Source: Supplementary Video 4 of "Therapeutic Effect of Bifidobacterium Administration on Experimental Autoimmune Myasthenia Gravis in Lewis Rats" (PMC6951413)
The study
The authors give bifidobacteria or lactobacilli to Lewis rats with experimental autoimmune myasthenia gravis. In culture, they also test how treating dendritic cells affects their encounters with T cells specific for R97-116, a peptide of the rat acetylcholine receptor.

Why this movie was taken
It is the TGFβ condition, filmed alongside untreated and bifidobacteria-treated dendritic cells. Rat bone marrow-derived dendritic cells were exposed to TGFβ (10 ng/ml, 4 h), washed, loaded with R97-116 (10 µg/ml, 2 h) and plated on collagen-coated dishes for 16 h. R97-116-specific CD4+ effector T cells labelled with the dye CFSE (green, looking yellow-green here) were then added. Single panel: green fluorescence over differential interference contrast (grey), in which unlabelled cells are also visible. 20X objective; 512 × 512 pixels, 1.31 µm per pixel according to the methods. One frame every 30 s, stated observation time 60 min (the file has 113 frames). No printed clock or scale bar.

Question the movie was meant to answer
How do the labelled T cells behave over time among peptide-loaded dendritic cells pre-treated with TGFβ?

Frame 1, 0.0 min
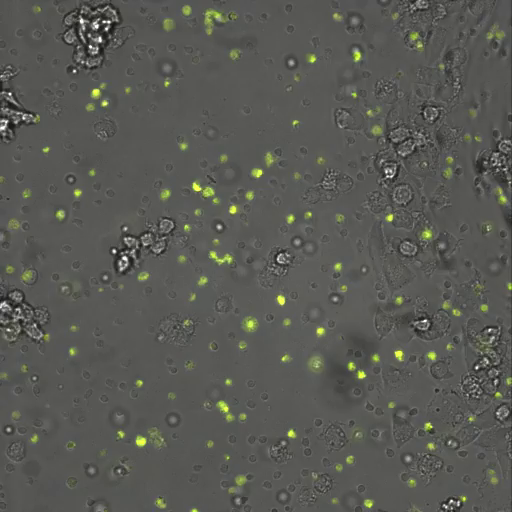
This culture tests the first step of CD4 T-cell help: a T cell crawls over dendritic cells and samples their MHC class II. If its receptor recognises the loaded peptide, here R97-116, it normally slows or stops and builds an immunological synapse, assisted by adhesion (LFA-1/ICAM-1) and costimulation (CD28 with CD80/86). TGFβ is known from other work to hold dendritic cells in a less mature, less stimulatory state. The experiment therefore asks whether T cells still arrest on these cells, and for how long, or keep moving. CFSE marks T-cell position and shape but does not report activation.

At the start, the labelled T cells are mostly scattered singly or in small groups, many of them in open spaces between the large cells. Most are compact and rounded, a few irregular or elongated, as crawling cells can be. The large granular cells, some clumped and some flattened with broad thin margins, are probably the dendritic cells, although bone marrow cultures also contain macrophage-like cells. A few T cells overlap them, but one frame cannot separate a synapse from chance proximity. Numerous unlabelled, lymphocyte-sized cells are of uncertain identity, possibly poorly labelled T cells or marrow-derived cells, so contacts involving unlabelled T cells could be missed.

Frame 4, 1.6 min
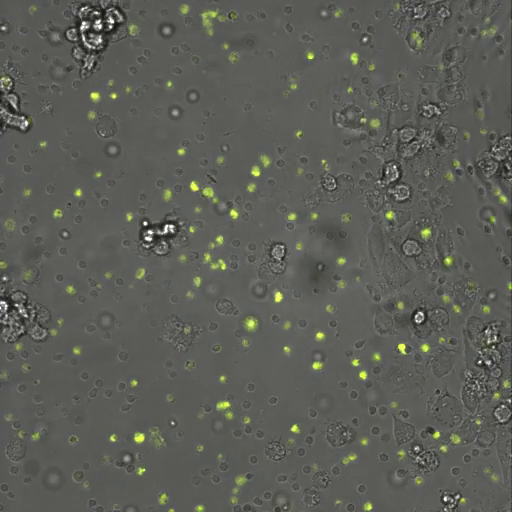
The T cells are still settling and have barely begun to explore. One labelled cell in the open area starts as a blurred halo, then becomes a compact sharp body within 30 s and stays near that spot, as expected of a cell sinking onto the collagen. Another appears beside a large flattened cell at the end, though whether it sank or crawled there is unclear.

Most labelled T cells shift by about a cell diameter or less. A few change more: a chain of T cells loosens into separate cells, and one elongates with a narrow extension, which suggests actin-driven motility, although residual fluid flow could account for some displacement. Because many of the slow cells touch no large cell, slowness here cannot be read as antigen-driven arrest; no new lasting contact can yet be identified.

The clump of probable dendritic cells compacts and moves quickly, so it is probably only loosely anchored, whereas the spread cells hold position.

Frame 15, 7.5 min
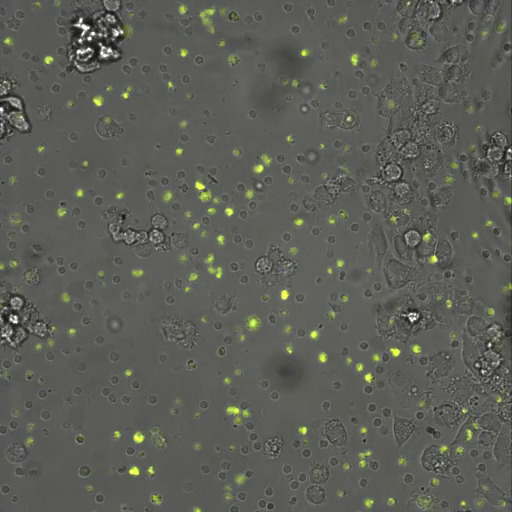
The probable dendritic cells do more than display peptide: one engulfs a labelled T cell. In the open area, a large oval cell raises ruffles around a T cell touching its edge at about 2.7–4.3 min, closes over it by about 5 min, and holds a dimmer CFSE body inside its outline by 7 min. That sequence is phagocytosis, in which actin-driven membrane wraps the target; immature dendritic cells and macrophages both do this, and whether the T cell was healthy or dying is unknown. At the flattened cells, another T cell lies over a large cell and loses about two-thirds of its signal between 3.8 and 7 min while free T cells keep theirs, so it too was probably covered or taken up.

Other encounters stay on the surface. One T cell overlaps a rounded cell's edge around 5.4 min, then lies adjacent, over a flattened cell. A second arrives early and stays beside a flattened cell for about five minutes. Most T cells, now settled, shift within one or two diameters whether or not they touch a large partner.

The central clump opens into a chain of rounded cells, and a nearby pair spreads ruffled margins.

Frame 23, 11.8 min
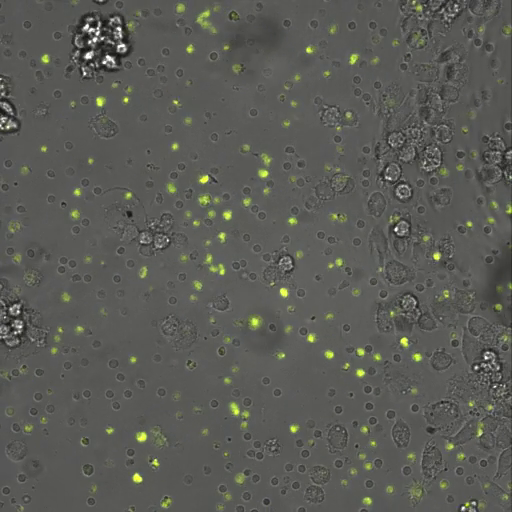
Another labelled T cell fades where it lies on the flattened cells. The T cell that had overlapped the rounded dendritic-like cell stays behind as that cell moves off, so it was not firmly bound to it, but its CFSE signal drops to about a third of its earlier level by 9 min while its position over the flattened cell barely changes. Burial under membrane or uptake is probable; free T cells do not fade, so bleaching is not the cause.

Elsewhere, the probable dendritic cells keep reshaping. The former chain draws together, and beside it a cell spreads a broad, nearly transparent lamella, probably by actin-driven protrusion; its curved edge passes around or under a nearby labelled T cell by 11.8 min. In the central cluster, one rounded cell flattens by about 9 min while its neighbour becomes the rounded one, so rounding passes between cells; the bright T cell just outside barely moves.

One T cell advances in a short burst around 8–9 min, then pauses near the flattened cells. Most others shift slightly or change outline, with or without a partner, so slowness alone shows neither antigen recognition nor a TGFβ effect.

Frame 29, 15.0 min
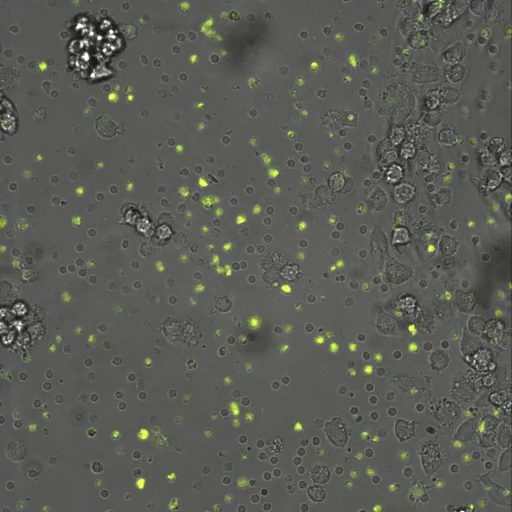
The probable dendritic cells keep extending and withdrawing membrane, which brings T cells within reach only briefly. The broad lamella that had reached a labelled T cell is largely gone by about 12.9 min. The T cell is not dragged with it and ends roughly a cell diameter away, so no firm adhesion had formed. The clustered cells then move onto the dark particle the lamella had overlain, possibly debris they are sampling or engulfing.

The rounded cell in the central cluster loses its bright rim between 14.5 and 15.0 min and becomes granular and ruffled, probably by flattening. This brings its edge close to the bright T cell beside it, a new candidate contact. Near the flattened cells, two T cells advance together, one reaching the edge of a cluster.

Some T cells in open areas now travel two to three diameters, but several neighbours, including unlabelled cells, shift the same way while spread cells stay put. Residual flow may therefore contribute, and sustained arrest is still not evident.

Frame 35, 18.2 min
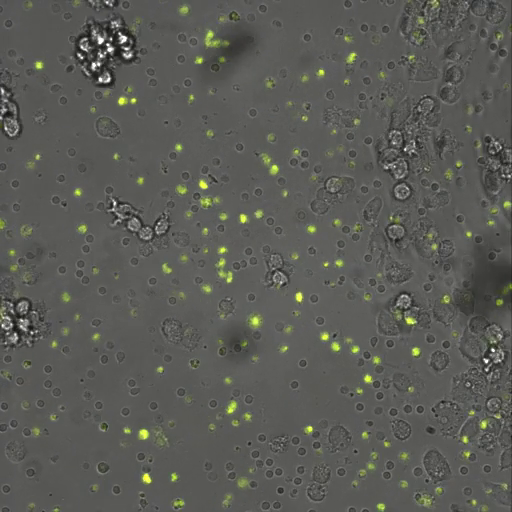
The flattened cells take hold of another T cell. The one that arrived early and stayed beside them had moved over a flattened cell by about 14 min; it now loses roughly two-thirds of its CFSE signal between 15 and 18 min without leaving. That fits burial or engulfment, close to the dimmer remnant of the T cell that faded there earlier, although overlay without depth cannot prove that either lies inside. In the open area, a ruffled, probable dendritic cell touches a small, weakly labelled irregular body from about 16 min and draws it to its edge by 18.2 min.

In the central chain, three bunched cells open into a V of four. The end cells elongate and ruffle, and one grows branched, dendrite-like processes from about 17 min, enlarging the area searched, but no labelled T cell meets these. In the central cluster, the flattened cells round up into two bodies by 17.1 min, and the bright T cell beside them ends about two diameters away. Shared drift may have carried it, but it was not firmly held.

A bright T cell at the edge of a granular, flattened cluster shifts to overlie it, a new candidate contact.

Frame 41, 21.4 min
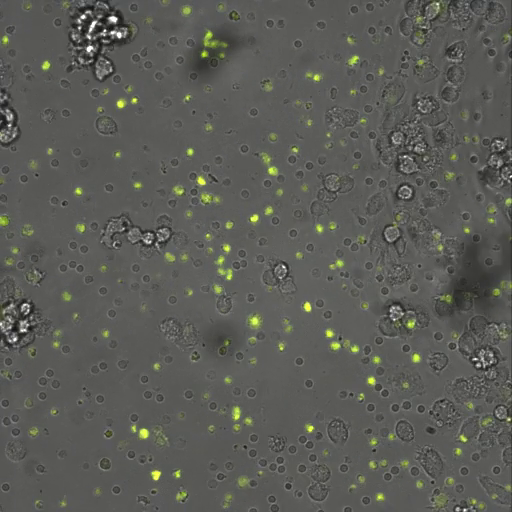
A probable dendritic cell in the open area takes in labelled material. The small CFSE body it had drawn to its edge lies inside its outline by 18.8 min, sits as a compact spot for about two minutes, and has nearly faded by 21.4 min. This fits uptake of a dying T cell or a fragment followed by dispersal or acid quenching, though the quenching is a guess. As the cell becomes smoother, a bright T cell on its other side comes closer, and their edges meet by about 20–21 min, a separate candidate contact.

Among the large cells near the flattened group, a T cell wedged against a rounded cell blurs and loses almost half its signal by 20.4 min, another probable case of covering or uptake. The T cell overlying the granular cluster keeps its place through this interval, an overlap of about six minutes, still mostly bright while a rounded cell shifts beside it.

The chain's branched processes withdraw by about 19.3 min and a broad, curled lamella replaces them, while cells in the central cluster alternate between rounding and flattening. The bright T cell once beside that cluster moves farther away while some neighbours stay put.

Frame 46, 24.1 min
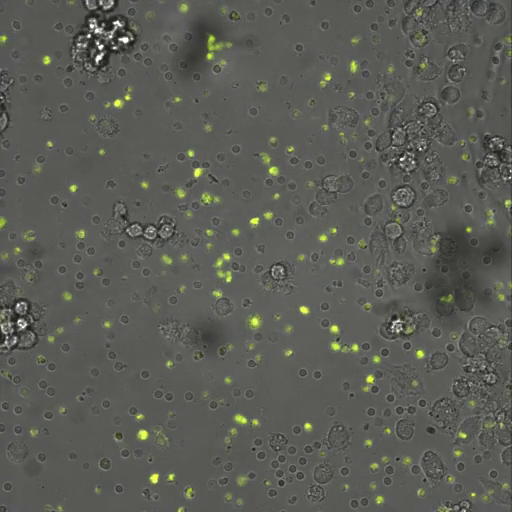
The T cell on the granular cluster passes from overlying a cell to lying within its outline. Between 21.4 and 23.6 min it loses about 60% of its CFSE signal, and what remains becomes a crescent bounded by the rounded cell beside it while a granular neighbour ruffles. Engulfment is the likeliest reading, since free T cells stay bright, though a T cell pressed beneath the rounded cell would look similar; dimming does not report activation. The T cell wedged against another large cell spreads into a diffuse patch inside that cell's outline, a second probable uptake in progress.

The open-area contact is different: the T cell keeps its brightness and shape at the edge of the dendritic-like cell as that cell draws in its pointed side and becomes rounder, so about three to four minutes of surface contact survive the reshaping.

Elsewhere, the chain's curled lamella flattens by 22.5 min, and one end cell then reaches outward while three stay round. The small central cluster ruffles and spreads. Most single T cells still change shape or shift about a diameter, including those touching no large partner.

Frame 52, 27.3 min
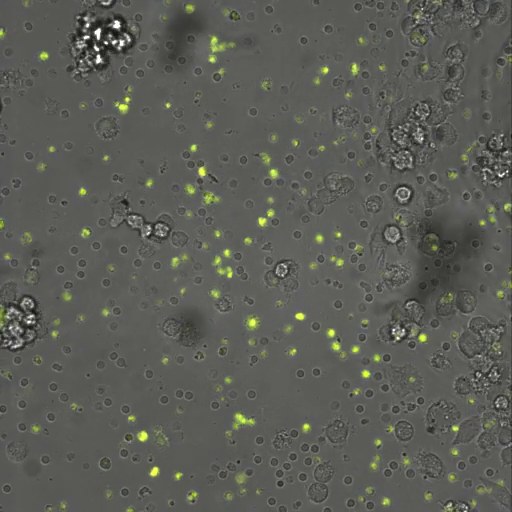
T cells that faded at the flattened cells now move with the cells that hold them. One of these cells rounds up from about 25.7 min, and the remnants of two T cells that had dimmed there separately, the first by about 9 min and the second after 15 min, both lie inside its rounded outline. Shared enclosure during rounding makes chance overlap unlikely and favours engulfment. In the granular cluster, the T cell that became a crescent keeps fading as a pale patch inside the rounded cell, and a faint spot persists over another flattened cell.

Free encounters also continue. One bright T cell advances about two diameters to the edge of the granular cluster as a pale cell there ruffles outward, a new candidate contact too recent to call a synapse. The open-area pair remains touching, now for about seven minutes, although the dendritic-like cell has become granular again.

Spreading keeps reversing: the central cluster separates into rounded bodies, probably as actin protrusion yields to cortical tension. T cells away from large partners still shift only about a diameter, so TGFβ's effect on motility remains unresolved.

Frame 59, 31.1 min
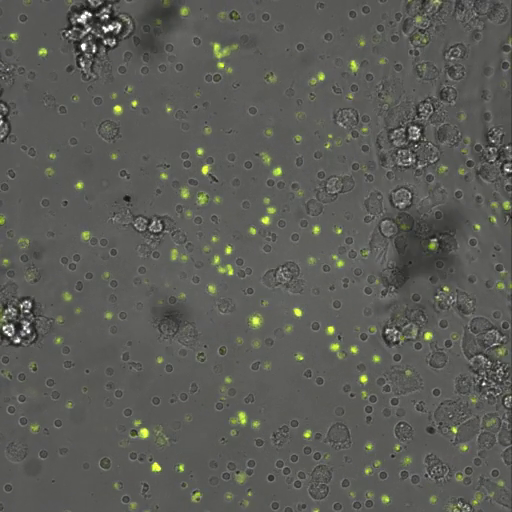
CFSE signal follows the large cells that took up or covered T cells, through strong changes of shape. The round cell holding the remnants of two T cells contracts into a small refractile body from about 30 min, and the two patches merge into one compact bright signal. The brightening probably reflects packing or a height change, not activation. A neighbouring large cell, with two T cells against it since the start, ruffles and rounds while their patchy signal stays at or within its margin.

The free encounters are looser. In the open area, a gap opens from about 28–29 min and reaches almost a cell diameter, ending roughly eight minutes of contact in which the T cell never dimmed. The bright T cell beside the granular cluster holds its place for about four minutes while the cluster reshapes, so it is not obviously being pulled along.

The chain cell at the dark particle flattens so thinly that only scattered granules mark it around the particle; whether the particle is inside, under or beside it cannot be told. Most other T cells move little, with or without a large partner.

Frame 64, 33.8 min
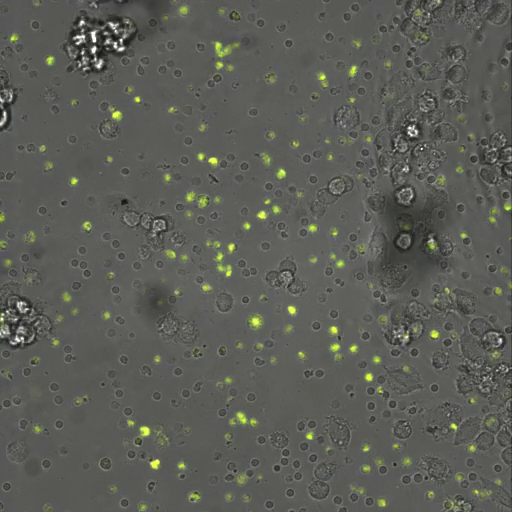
The free T cells still show only local, short encounters. In the open area, the T cell that left its dendritic-like partner stays roughly 5–10 µm away, so that contact has not resumed. A different bright T cell meets another solitary cell, the oval one that engulfed a T cell early in the movie, from about 32 min and stays at its edge to the end of this interval. It keeps its brightness, so this is surface contact so far.

Near the flattened cells, a rounded cell moves across its neighbour, passing the faint CFSE patch around 33.2 min and leaving it behind. The patch, the remnant of a T cell that dimmed there in the first minutes, is therefore held on or in its own cell and does not lie loose on the surface. The compact refractile cell also keeps its signal.

Elsewhere, the central cluster opens into a rosette, with one round cell amid three others, and the chain's end cell rounds up beside the dark particle. This reshaping recruits no obvious labelled T cells, and most T cells elsewhere shift only about a diameter.

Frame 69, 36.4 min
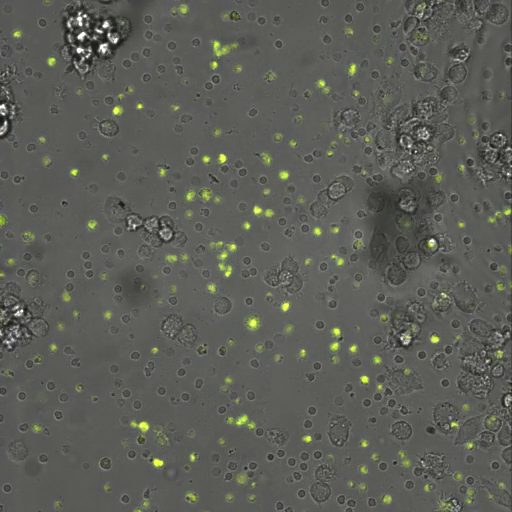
The probable dendritic cells are still doing most of the searching, and the T cells do not respond in any obvious way. Near the flattened cells, the cell carrying concentrated CFSE signal unfolds irregularly at about 34.8 min. A rounded neighbour crosses to its edge and then moves on without taking the signal along. The carrier then contracts again, leaving one compact bright spot inside its outline. Because the signal survives both spreading and rounding, it is probably internalised remains of the two T cells that faded there. The travelling neighbour settles against another large cell and loses its bright rim by 35.9 min, probably as it flattens.

In the open area, the bright T cell separates from the oval cell by about 35.4 min, after roughly three minutes of contact. At the other solitary cell, the earlier T-cell partner drifts back until a gap of only about 5 µm remains. Both fit intermittent touching more than stable arrest.

A thin lamella around the dark particle thickens into a granular disc as the cell there draws in, while the neighbouring chain cell puts out a pointed process. The particle therefore lies under, on or within a spread cell.

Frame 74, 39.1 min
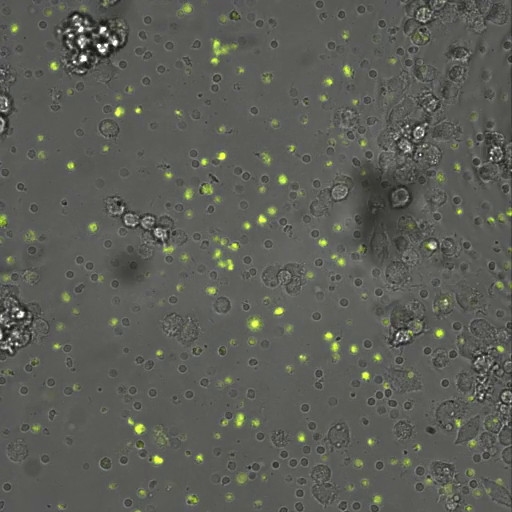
The chain makes contact with material at both ends. At one end, the spread cell over the dark particle contracts into a round body by about 38.6 min, and the particle stays within or against its outline, so uptake or firm attachment is more likely than chance overlap. At the other end, a chain cell extends a process toward a bright, elongated T cell and reaches its edge at about 38.6–39.1 min, a new candidate contact that the dendritic-like cell made by reaching out.

Similar contraction occurs among the flattened cells, where an irregular cell becomes compact and bright-rimmed by 38 min. The carrier beside it keeps its compact CFSE spot. The central rosette rounds at its core, then its outer cells spread by 39.1 min, bringing an edge against a dim T cell.

Several free T cells shift one to two diameters in different directions, so uniform flow cannot explain it all. Their steps reverse as often as they continue, and small unlabelled cells move similarly, so passive jiggling of weakly attached cells may contribute as well as slow crawling. They do not converge on the dendritic cells, and no general arrest appears.

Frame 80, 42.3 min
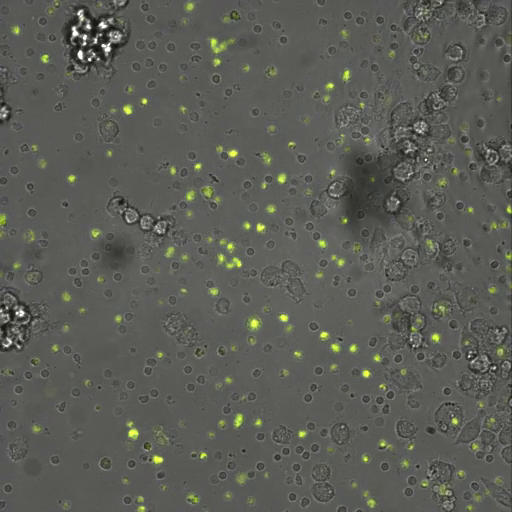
Material marked with CFSE stays with its probable dendritic cell through yet another shape change, whereas most free T cells still keep only loose company with these cells. The compact carrier near the flattened cells relaxes from about 40.7–41.2 min and is a broader, granular cell by 42.3 min, its signal spread into a dimmer patch inside the outline. Loss of cortical tension would flatten cell and contents together, as expected if the remains of the T cells that faded there are internal.

A new overlap forms nearby: a bright T cell that had been between a spindle-shaped cell and a broad granular cell lies within the granular cell's outline by about 41 min. It is still fully bright, so this shows position over the cell, not uptake.

The central rosette's round core flattens within 30 s, and the cluster later opens into three lobes. The dim T cell at its edge ends slightly apart, so that new contact did not hold.

The chain's end cell loses its bright rim, but the dark particle remains at its margin, again favouring firm attachment or uptake. Free T cells shift about one diameter in differing directions, with no visible convergence or general arrest.

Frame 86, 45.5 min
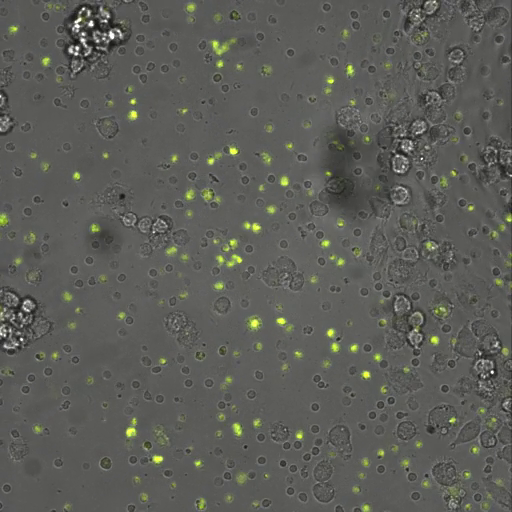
The probable dendritic cells switch between spreading and rounding independently of their neighbours, and this still draws in no obvious new T cells. The chain's end cell flattens into a broad granular sheet with the dark particle inside its outline. The particle shifts by about 5 µm as the cell spreads, so it is not firmly stuck to the collagen; attachment to the cell or uptake remains likely. Meanwhile, the central rosette draws its lobes together, and among the flattened cells several stretched or ruffled bodies become smoother and rounder from about 43.4–43.9 min, probably as cortical actomyosin tension overtakes protrusion.

In a neighbouring large cell, the CFSE patch becomes more concentrated while the thin margins stay spread. Two labelled T cells lay against this cell from the start of the movie, so the patch is probably what remains of them, now bound or internalised. The T cell overlying the broad granular cell keeps full brightness. The open-area T cell ends slightly farther from its partner, with a gap of nearly a cell diameter. Elsewhere, T cells rearrange locally, shifting a diameter or so in different directions, without general arrest.

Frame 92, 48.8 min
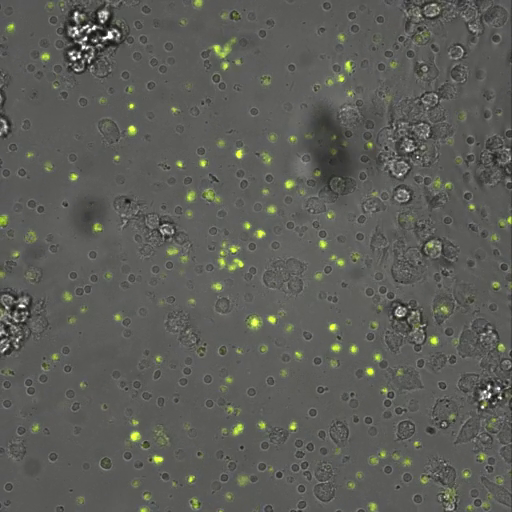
Another T cell fades over a large cell. The T cell lying within the outline of the broad granular cell, bright for several minutes, loses about 70% of its CFSE signal between 45.5 and 48.8 min and becomes a soft, irregular patch there. As with the earlier cases near the flattened cells, covering or engulfment is probable, and a focus change cannot be fully excluded.

Near the flattened cells, one body containing CFSE stays rounded with a bright rim and keeps its signal, while another carrier elongates around a dimmer patch. In the chain, the broad end cell contracts from about 47.7 min into a rounder body with a trailing process, and the dark particle moves several micrometres with it, as expected of firm attachment or uptake.

The central rosette flattens into four ruffled lobes without capturing a T cell. A refractile cell shifts roughly 30 µm within about a minute, fast for crawling, so it is probably loosely anchored and slides or rolls. Most free T cells still shift about a diameter in differing directions, without general arrest.

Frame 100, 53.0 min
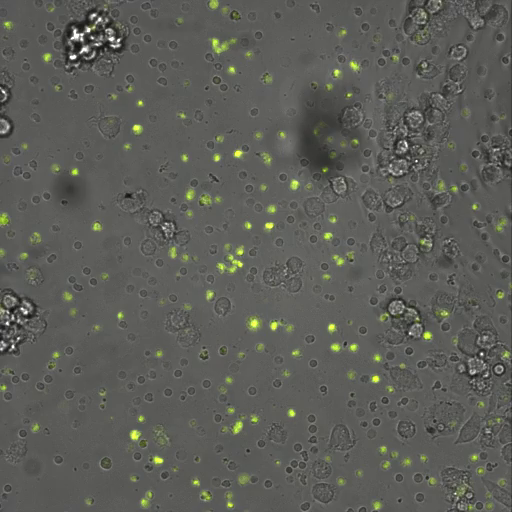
The probable dendritic cells keep cycling between rounding and spreading, and the T cells beside them still neither gather nor arrest as a group. Near the flattened cells, one bright-rimmed round cell becomes irregular at about 50.4 min and then rounds again. Just beyond it, a flattened cell contracts by about 52.5 min next to a bright T cell, and their edges meet by 53 min without evidence of a synapse. The T-cell patch in the broad granular cell fades further.

The bright-rimmed CFSE carrier loses its rounded form by about 51 min. A compact signal ends roughly 10 µm from its former site, at the edge of the flattened cluster, so it may have shifted with the carrier or partly separated from it.

In the open area, the oval cell that engulfed a T cell early on grows branched, filopodium-like processes. At the other solitary cell, the former T-cell partner returns, and their edges meet again by 53 min after more than 20 min apart, so that pair keeps re-encountering without lasting adhesion. The chain's end cell withdraws its trailing process and re-spreads with the dark particle still inside its outline, again compatible with attachment or uptake.

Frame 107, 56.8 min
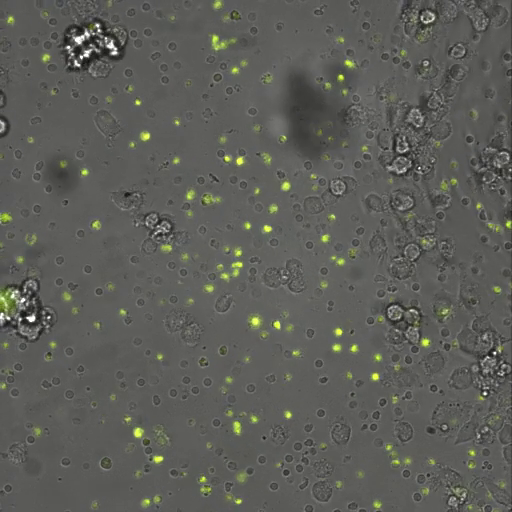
The T cells still shift locally without gathering on the probable dendritic cells, nearly an hour after filming began. In the open area, the renewed contact lasts only until about 54.6–55 min; the T cell then ends almost a cell diameter away as the dendritic-like cell becomes elongated. The nearby oval cell draws in its branched processes and lengthens too.

A free T cell comes to rest beside another labelled T cell, showing that T cells can pause together with no dendritic cell between them.

Beside the chain, the elongated T cell that a process reached earlier again touches a spreading, ruffled margin from about 54.6 min. The bright T cell beside the flattened cells touches a rounded cell until about 55.7 min and remains close, still bright, as the cluster rounds; faint CFSE persists within nearby outlines, compatible with T-cell remains that were taken up or covered.

Diffuse CFSE appears in the refractile clump as it shifts into view, probably T cells or labelled material within or above it, not new recruitment. TGFβ's effect cannot be judged from this condition alone.

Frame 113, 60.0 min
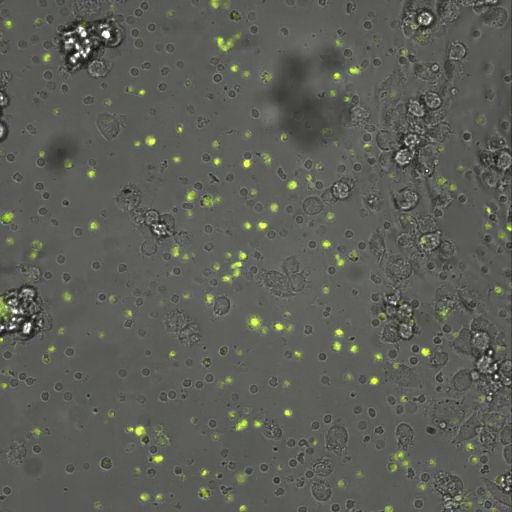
The movie closes with most T cells in loose, short-lived encounters, while a few have disappeared into the probable dendritic cells. By about 59.5 min, the rounded bodies among the flattened cells lose much of their bright rims and become ruffled and granular. The bright T cell beside them shifts away and ends with a wider gap, arguing against firm adhesion. A nearby carrier becomes rounder and bright-rimmed while keeping its CFSE patch, as expected of internalised T-cell remains.

In the open area, the elongated dendritic-like cell rounds up, and its recurrent T-cell partner returns almost to its edge from about 58 min, still bright. The T cell at the chain's ruffled margin changes shape and shifts along it, remaining close without proving a synapse.

Over the hour, two outcomes stand out: bright T cells that met and parted at cell surfaces, and at least seven that were engulfed or probably so, about one in twenty of those labelled. No general arrest developed. T cells away from large partners moved only slightly more than those on them, so slowness does not report recognition, and neither outcome can be assigned to TGFβ from this field alone.

